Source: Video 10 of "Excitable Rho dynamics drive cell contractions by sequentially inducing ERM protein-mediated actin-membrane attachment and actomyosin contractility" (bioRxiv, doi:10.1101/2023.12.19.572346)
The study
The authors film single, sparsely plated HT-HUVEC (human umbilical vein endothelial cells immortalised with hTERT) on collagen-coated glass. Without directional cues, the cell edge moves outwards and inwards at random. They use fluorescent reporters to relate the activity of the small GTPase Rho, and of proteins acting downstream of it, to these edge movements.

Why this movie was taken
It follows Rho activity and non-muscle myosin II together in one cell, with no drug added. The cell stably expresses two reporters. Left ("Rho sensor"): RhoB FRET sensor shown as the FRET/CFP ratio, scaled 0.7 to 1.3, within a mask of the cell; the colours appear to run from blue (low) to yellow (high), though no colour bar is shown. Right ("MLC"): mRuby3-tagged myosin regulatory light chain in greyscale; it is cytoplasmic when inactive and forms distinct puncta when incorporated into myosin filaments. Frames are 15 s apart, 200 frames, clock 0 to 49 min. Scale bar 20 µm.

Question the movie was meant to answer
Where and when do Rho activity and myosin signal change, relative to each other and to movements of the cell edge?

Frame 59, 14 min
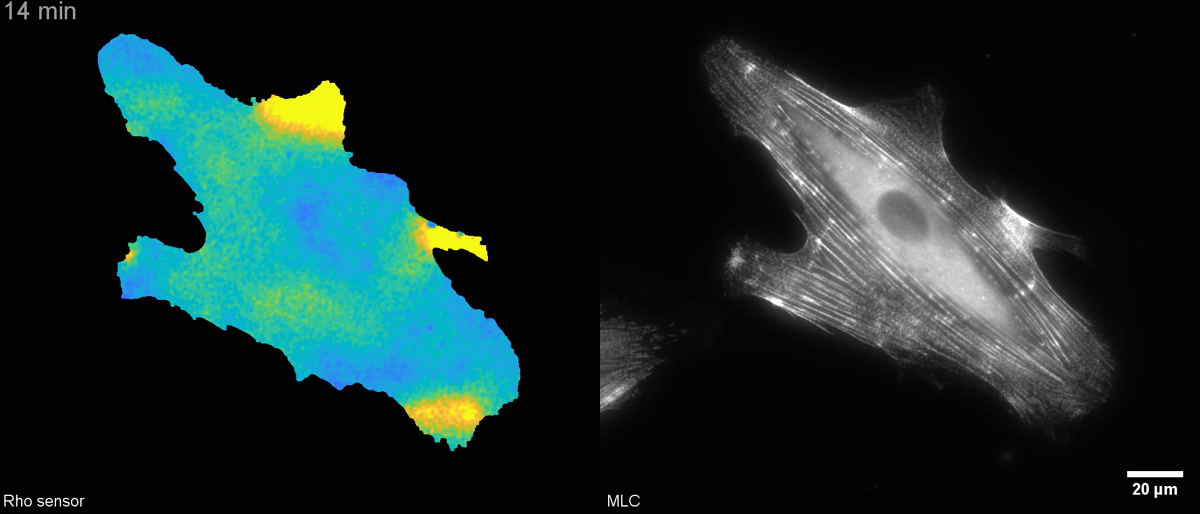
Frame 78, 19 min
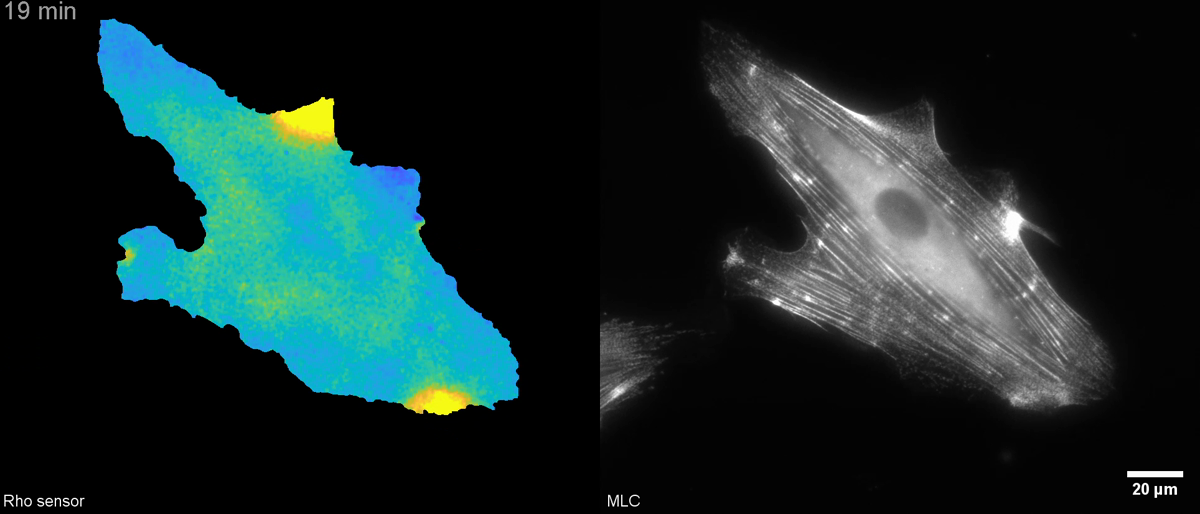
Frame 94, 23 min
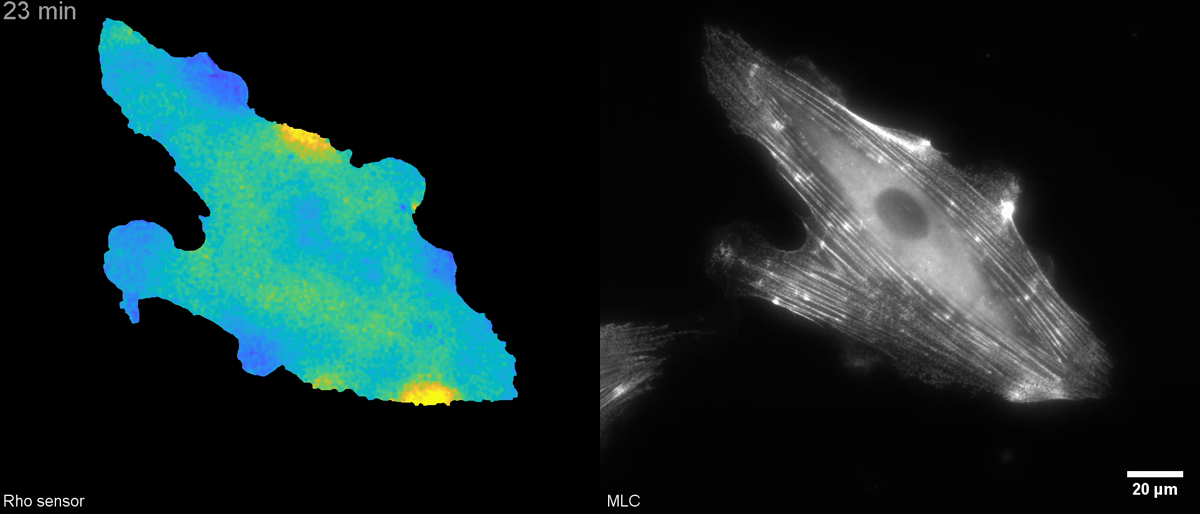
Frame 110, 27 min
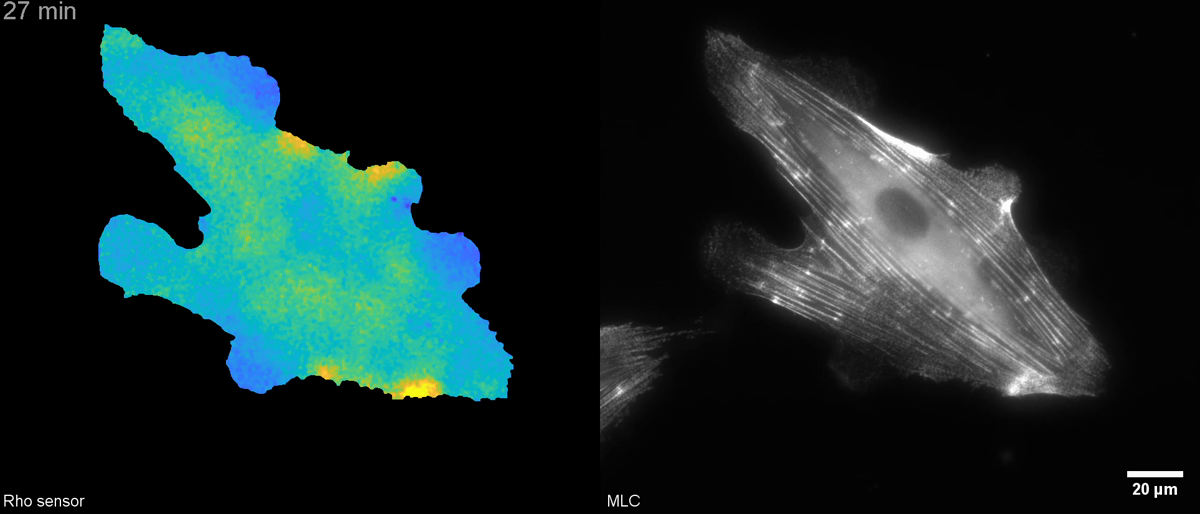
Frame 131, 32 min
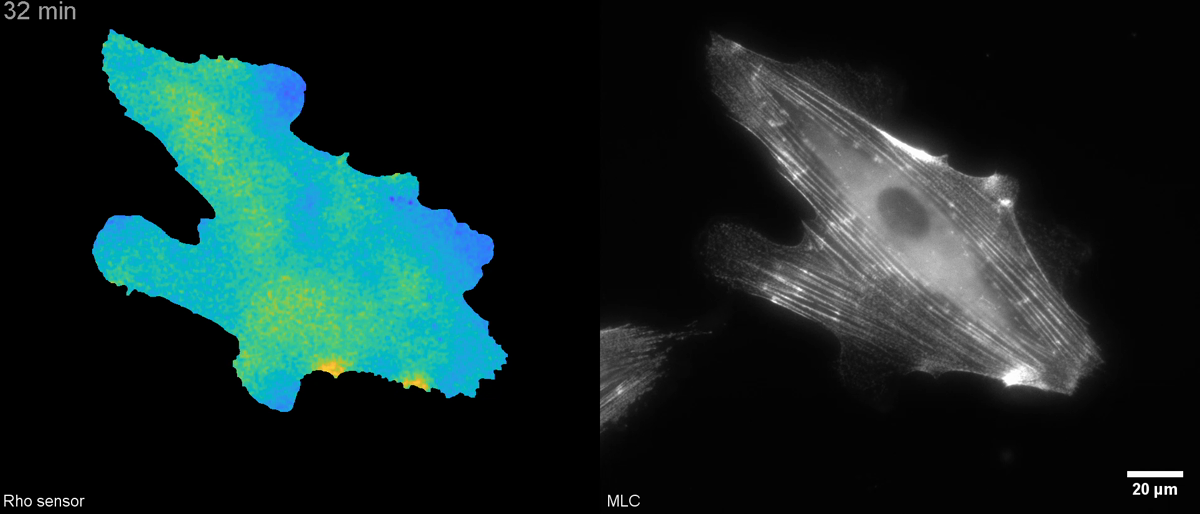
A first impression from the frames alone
Several distant low-Rho protrusions start or expand almost together as the old lobes finish collapsing. Seen: between about 19 and 22 min, rounded low-Rho bulges appear or enlarge at four separated sites within roughly 2 to 3 min. The upper lobe's final collapse occurs in the same interval, just after the tail has finished most of its shortening. The notes treat the edge stretches as semi-independent, but this near-synchrony hints at a whole-cell signal. Established: lower membrane tension can permit actin-based protrusion, and contraction can raise internal pressure. Inference: retraction of two large lobes may free membrane or raise pressure, releasing protrusion elsewhere. The opposite lobe is a weaker example, because a neighbour touches it at about the same time.

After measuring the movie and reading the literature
Cell bulges begin close together, possibly by chance
In one endothelial cell, four separated stretches of edge with low Rho activity gained new area from about the same two minutes, but only three of them were counted as fresh starts and such clustering is not clearly more than independent stretches of edge would produce.

What is missing comes first. A claim that retraction releases distant protrusions needs many cells, onset times aligned to large retractions with near and far sites separated, and a tension measurement or an induced retraction. None could be done from this movie, and the clustering test I could run did not clearly support it.

Seen: in this one cell, four separated edge stretches gain area from about frames 75-81, within 1.5-2 min: below the upper tip, beside the old tail, lower flank and opposite lobe. They show low-Rho colours and are visible in the myosin channel. Focus is steady and frames are not repeated. The cell is near its minimum area, about 10,140 µm² at frame 76.

"Start almost together" is only partly right. Three of the four sites count as new onsets in the largest burst; the lower flank does not. Segmenting sustained protrusions spreads the four starts over 6 min at 0.8 µm/min (frames 71, 75, 81, 95) and further at 0.5 µm/min. Two sites adjoin retracting lobes, and the opposite lobe meets a neighbouring cell. Order is mixed: the lower tail retracted fastest near frame 58, but the upper lobe at frames 87-90, and the thin side tail is still seen in the myosin channel at frame 81.

Clustering: shifting perimeter sectors independently gives p = 0.23-0.38 at four settings and 0.048 at one, uncorrected. With 9-15 large events, three starts within 2.5 min arise by chance in 37-91% of films and four in 4-30%. The window was chosen because it was striking. The test has low power, so independence is not proved either.

Other movies: Video 4 reaches p < 0.05 at one of five settings. Its largest buds flank a collapsing tail, though weaker distant onsets also contribute. Videos 1 and 2 show no excess. Here onsets follow retraction by 3-5 min (r = 0.38-0.39), which favours coupling, as does zero-lag correlation in Videos 1 and 2; but the lagged onset relation is weak in Videos 4 and 1 and negative in Video 2.

The paper crops the upper lobe in Fig. 4a, where a new low-Rho bud is visible without comment. I found no synchrony analysis in what I read. Long-range inhibition of protrusion by membrane tension is known in neutrophils (PMC4900667); what would be new is only a spontaneous endothelial example.

Inference: chance overlap with local replacement, about 65%; whole-cell release, about 20%. The cause is untested.

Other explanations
1. Whole-cell release: retraction lowers tension or frees membrane, permitting protrusion elsewhere (about 20%).
FOR: the lagged onset relation above; in Video 4 buds appear as a tail collapses (frames 44-56), burst p = 0.013, 0.062, 0.097, 0.11 and 0.29, 0.03-0.06 in a check. The largest Video 4 buds flank the tail, but weaker onsets further away (windows 54-75 and 165-171) are also in the burst, so a remote part is not excluded. Total protrusion and retraction correlate at zero lag in Video 2 (r = 0.59, p < 0.001) and Video 1 (0.13, p < 0.001) and barely in Video 10 (0.02, p = 0.02); this may be area constraint or mask noise.
AGAINST: at 3-5 min the onset relation is 0.09-0.16 in Video 4, 0.02-0.22 in Video 1 and negative (-0.14 to -0.16) in Video 2. The best lagged total correlation in Video 10 is 0.03, p = 0.39-0.41. Upper-lobe fast collapse and side-tail release come after the buds start.
2. Contraction-raised pressure (about 5%). FOR: rounded fronts, myosin-rich retracting lobes. AGAINST: growth at about 1-2 µm/min lasting minutes; pressure not measured.
3. Imaging or external event (about 3%). FOR: near-common timing. AGAINST: stable sharpness, no repeated frames, both channels, other edges retracting.
4. Neighbour contact at the opposite lobe only (possible contributor, about 30%, not exclusive of the others). FOR: lamella adjacent by about frame 70, touching or overlapping by 75-85. AGAINST: cannot explain the other sites.
Remaining probability, about 7%: something else.

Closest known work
Nearest opened: PMC4900667 (passages), neutrophils. Protrusion raises membrane tension, a long-range inhibitor of actin assembly; it cites that lowering tension gives uniform activation. Same: the proposed global link. Left as new: only a spontaneous, unmanipulated candidate instance in one endothelial cell, without a tension measurement.
PMC11378911 (passages): published version of this study; local Rho low in protrusions, high in retractions; no remote coupling found.
PMC7725310 (passages): first pseudopods start at random and an extending one inhibits a second; amoeboid and other cells. It supports random starts as a baseline but predicts inhibition rather than clustering.
PMC10724141 (passages): Rho GTPase crosstalk in local protrusion-retraction cycles; no distant coupling in the passages found.
Not opened: De Belly 2023, Cell 186:3049 (reference), long-range tension propagation. Chen, around 1979, retraction-induced spreading of fibroblasts: from memory, not returned by the search in a check, so an untested lead.

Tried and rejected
Rejected: repeated frames, focus change and mask threshold as causes of the buds. Wrong scale (22 px, from text) corrected to 56 px. Script error rerun.
Fraction of edge protruding does not vary more than the shifted null in Video 10 (p = 0.72-0.77), Video 2 (0.77-0.88) or Video 1 (0.99); the same statistic is positive in Video 4 (0 of 2,000 shuffles), so it can detect a case.
Largest onset burst in Videos 2 and 1: p = 0.41-0.99 and 0.75-1.00.
Tests the claim needs but not done: near/far separation of retraction-aligned onsets, a p value for the 3-5 min lag, correction for five settings, many cells, tension measurement, induced retraction.

